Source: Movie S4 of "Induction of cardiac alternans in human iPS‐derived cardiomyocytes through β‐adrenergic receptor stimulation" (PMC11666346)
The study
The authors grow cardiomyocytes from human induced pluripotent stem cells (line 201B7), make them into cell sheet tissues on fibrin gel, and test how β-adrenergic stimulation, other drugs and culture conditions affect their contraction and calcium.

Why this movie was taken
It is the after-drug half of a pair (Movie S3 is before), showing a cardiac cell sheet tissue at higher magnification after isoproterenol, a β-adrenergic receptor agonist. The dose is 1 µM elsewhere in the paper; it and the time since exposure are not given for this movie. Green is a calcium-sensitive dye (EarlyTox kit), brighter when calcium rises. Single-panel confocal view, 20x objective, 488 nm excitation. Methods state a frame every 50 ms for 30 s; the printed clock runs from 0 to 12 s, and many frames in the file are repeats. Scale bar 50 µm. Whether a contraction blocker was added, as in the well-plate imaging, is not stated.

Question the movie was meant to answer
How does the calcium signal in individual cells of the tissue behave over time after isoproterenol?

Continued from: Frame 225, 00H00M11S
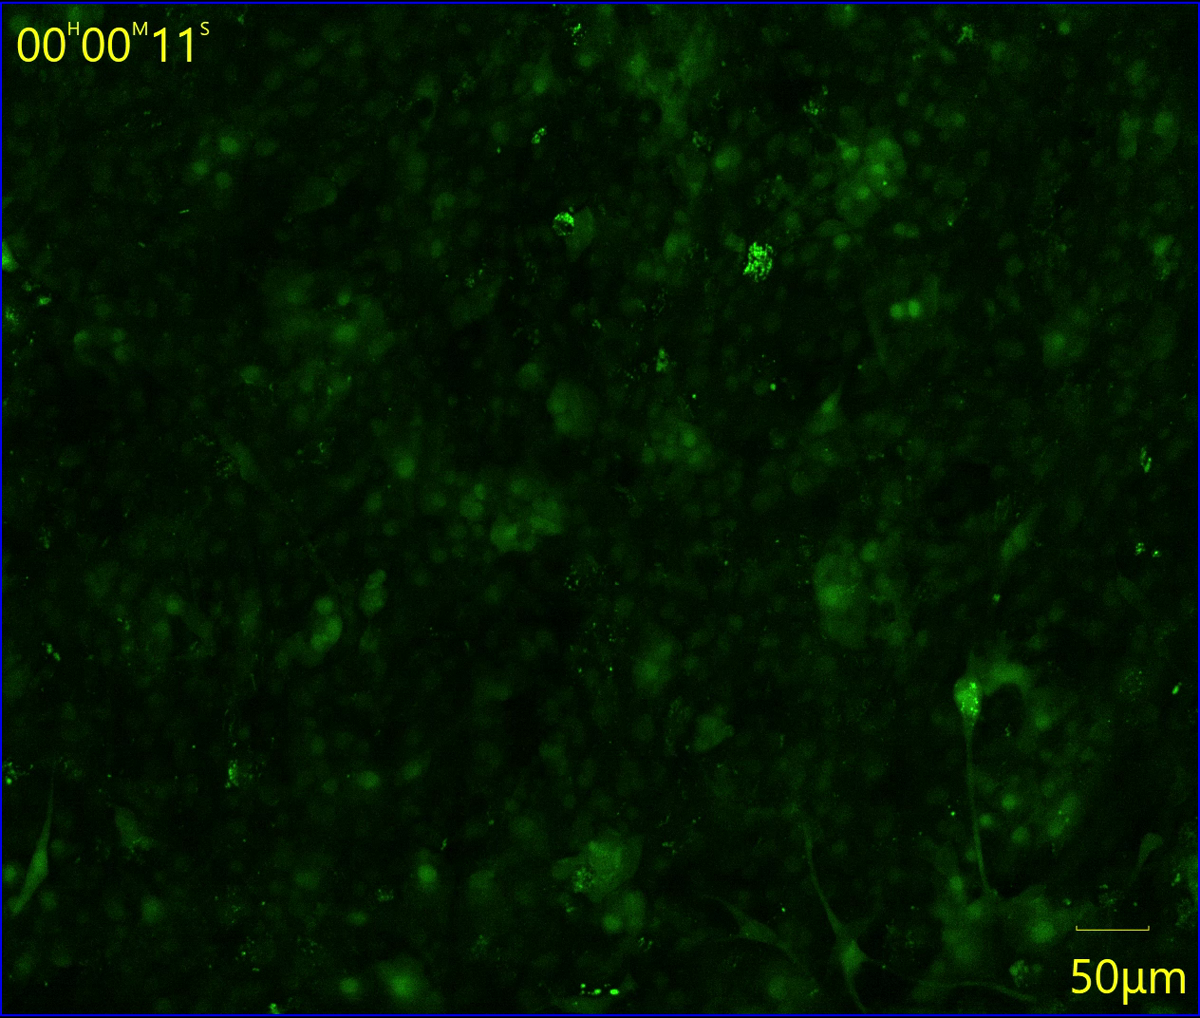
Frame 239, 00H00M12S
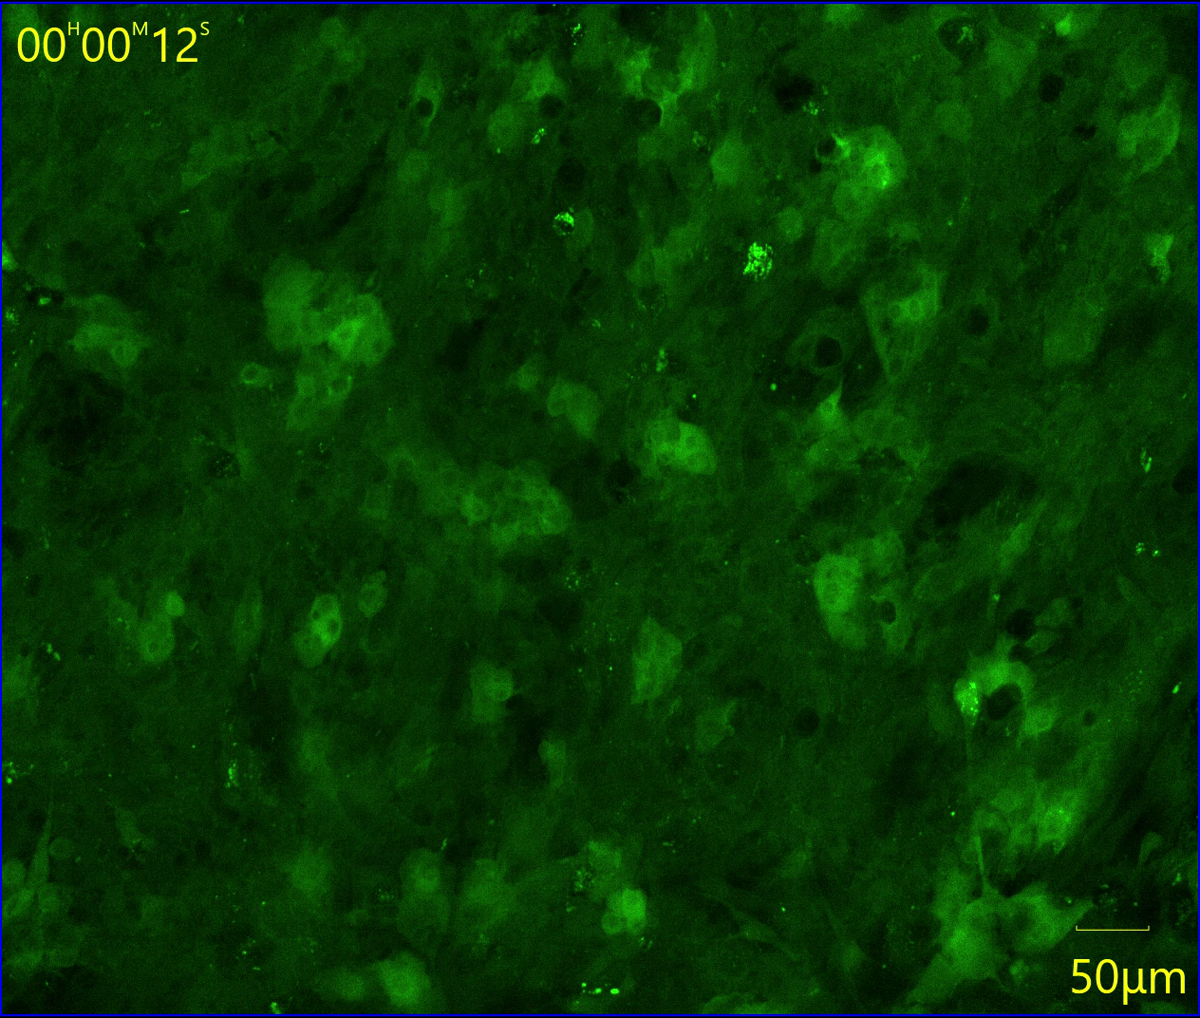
The cardiomyocytes finish the twelfth beat, rest in diastole and fire a thirteenth, caught with calcium high across the whole sheet. First the nuclear tail drains: the angular myocyte's paired spots fade and merge into the faint pool around them, and the slender cell beside the upper myocytes is unmasked, then lost again in the glow of the new beat.

In several myocytes, including members of the rounded cluster left of centre, the cytoplasm now surrounds darker rounded centres, whereas rounded spots outshone the cytoplasm during decay. This reversal supports the nuclear reading: sarcoplasmic reticulum release fills the cytosol first, and calcium probably enters the nuclei through their pores with a delay. In other cardiomyocytes, nuclear transients peak and decline later than cytosolic ones [PMC4405540]. Some dark centres could instead be vacuoles.

The thirteenth beat starts 0.92 s after the twelfth, the short interval that precedes each low beat, and its peak is lower than the twelfth's. The printed clock reads ten at one onset and twelve at the next only because it advances unevenly; the rhythm has not slowed and averages about 63 beats per minute. The granular clusters remain constant.

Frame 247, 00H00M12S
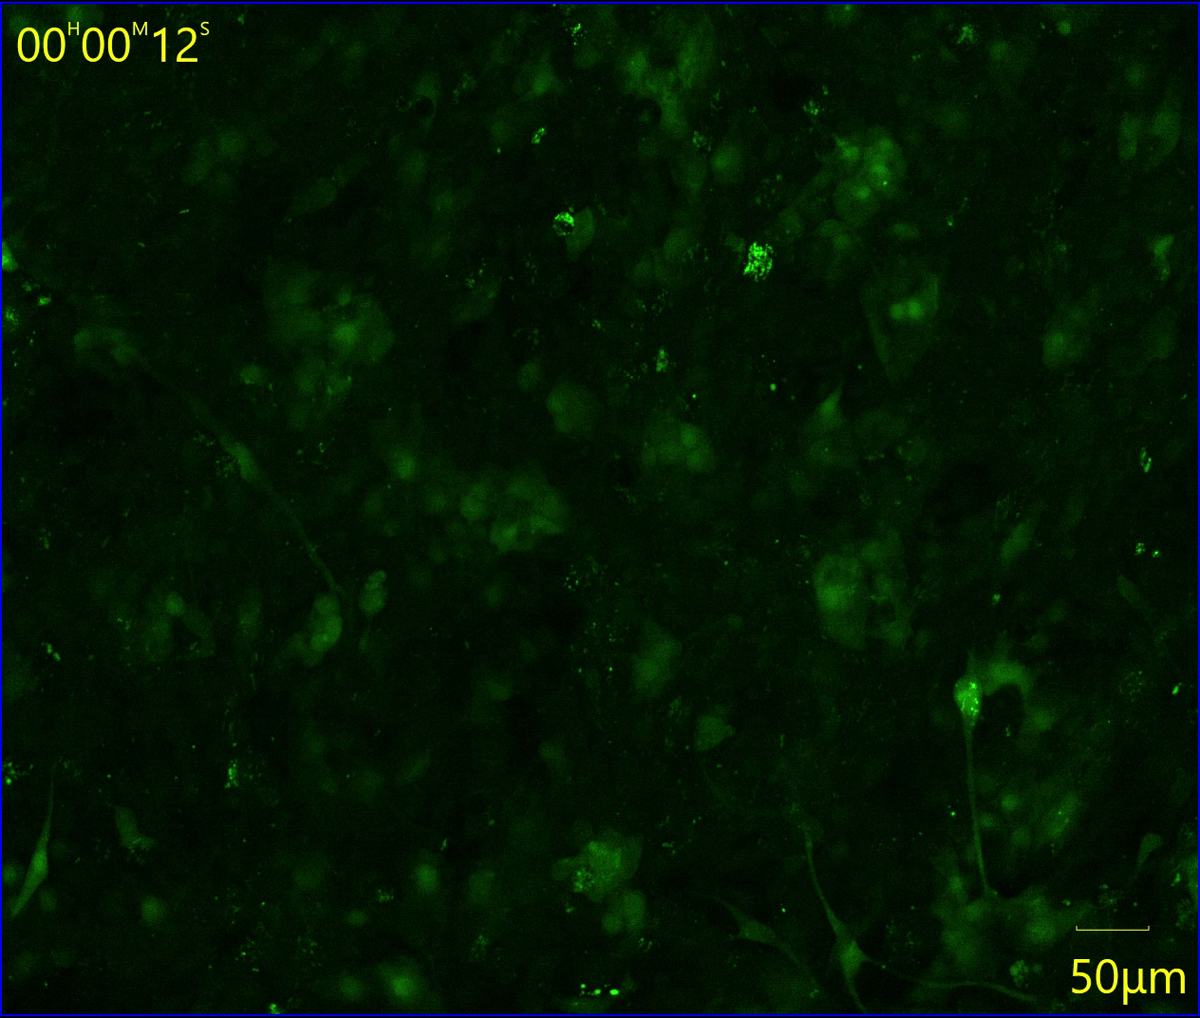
The cardiomyocytes clear the thirteenth calcium transient in the two phases typical of the low, long beats. Calcium drops to an intermediate level, lingers there for about a quarter second, then falls steeply across the sheet while the clock still reads 12 seconds, probably as the action potential ends and SERCA and the exchanger overcome residual entry. No fourteenth beat has begun.

Several myocytes now complete the reversal seen at the peak. An oval cell left of centre with darker rounded centres fills in, and the rounded cluster above it breaks into lit spots as its cytoplasm dims. The angular myocyte keeps its bright pair. This supports delayed calcium entry into nuclei followed by slow clearance, and makes vacuoles unlikely for those centres, since a vacuole would stay dark.

The long spindle cell and the multipolar cell emerge during the intermediate level, before the steep fall. Unmasking alone is therefore an incomplete explanation; a late calcium rise, as in earlier long beats, is the likelier cause because the tissue hardly moves in this form of beat. The steadily bright bottom group regains its broad outline only as the surrounding glow fades. The granular clusters stay constant.

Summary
Cardiomyocytes in the sheet cycle calcium spontaneously and nearly together, producing 13 beats in about 12 s. Gap junctions probably spread each action potential too fast to resolve here; early brightening of the upper and lower margins is camera row order. Calcium entry and sarcoplasmic reticulum release then flood the cytosol, and SERCA and the exchanger clear it. At 2 s the whole sheet is raised, and by 5 s it is in diastole. At 9 s the cytoplasm has largely cleared but rounded probable nuclei remain lit, and the thirteenth beat is decaying at 12 s.

The rate is about 63 per minute, and two forms of beat alternate strictly. Odd beats are low with a plateau, lasting about 0.46 s; even beats rise about 1.5 times as high but last about 0.25 s. Intervals alternate too, about 0.98 s before a tall beat and 0.92 s before a low one. The full 30 s record holds 31 beats and the pattern never breaks. Granular clusters never cycle, consistent with trapped dye.

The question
After isoproterenol, most cardiomyocytes show repeated, nearly synchronous calcium transients with a fast rise, a steep cytosolic fall and a slow tail in probable nuclei. The angular myocyte shows this well: at 2 s the whole cell is lit, at 9 s a bright pair remains, and at 5 s that pair is dim. Other cells differ, since the rounded cell with one process stays bright throughout.

The movie answers the question well for rhythm, coordination and transient shape at 50 ms per frame. The paired movie before the drug shows a different field beating every 2.05 s, with transients lasting about 0.9 s and no alternation. Faster beating and shorter transients therefore fit β-adrenergic stimulation. Single, different fields, an unstated exposure time and no washout or β-blocker test mean the drug's part is likely rather than proven, and peak sizes cannot be compared.

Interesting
1. Calcium transients alternate between low, long and tall, brief beats across the whole field, and granule displacement near the bottom of the tissue alternates too, so contraction probably does. A separate pair of well-plate recordings from the same study also alternates after isoproterenol and not before. I am confident in the alternans and less so in its cause. A large release may shorten the action potential by inactivating L-type channels, as proposed for discordant alternans in rabbit heart [PMC6933003]. A voltage dye and pacing at the same rate without the drug would test it.

2. Rounded centres, probably nuclei, fill after the cytosol in some cells and empty later, beat after beat. In the angular cell's brief beats, the cytosol falls by half in about 0.1 s and the nuclei in about 0.2 s, and the fading signal keeps the shape of two sharp nuclei, so focus is not the cause. Nuclear calcium might therefore integrate beats and influence transcription. A nuclear-targeted calcium sensor with a nuclear stain would test it.

3. Slender cells, possibly fibroblast-like or neuron-like, follow the beat slowly. The lower-left spindle cell rises on every beat, peaking about 0.3 s after onset in long beats. The multipolar cell rises for about half a second after most long beats, weakly after the third, and decays across brief ones. This could mean weak electrical coupling that needs sustained depolarisation. Confidence is moderate for delayed calcium and low for the mechanism. Cell-type markers and gap-junction block would separate the possibilities.

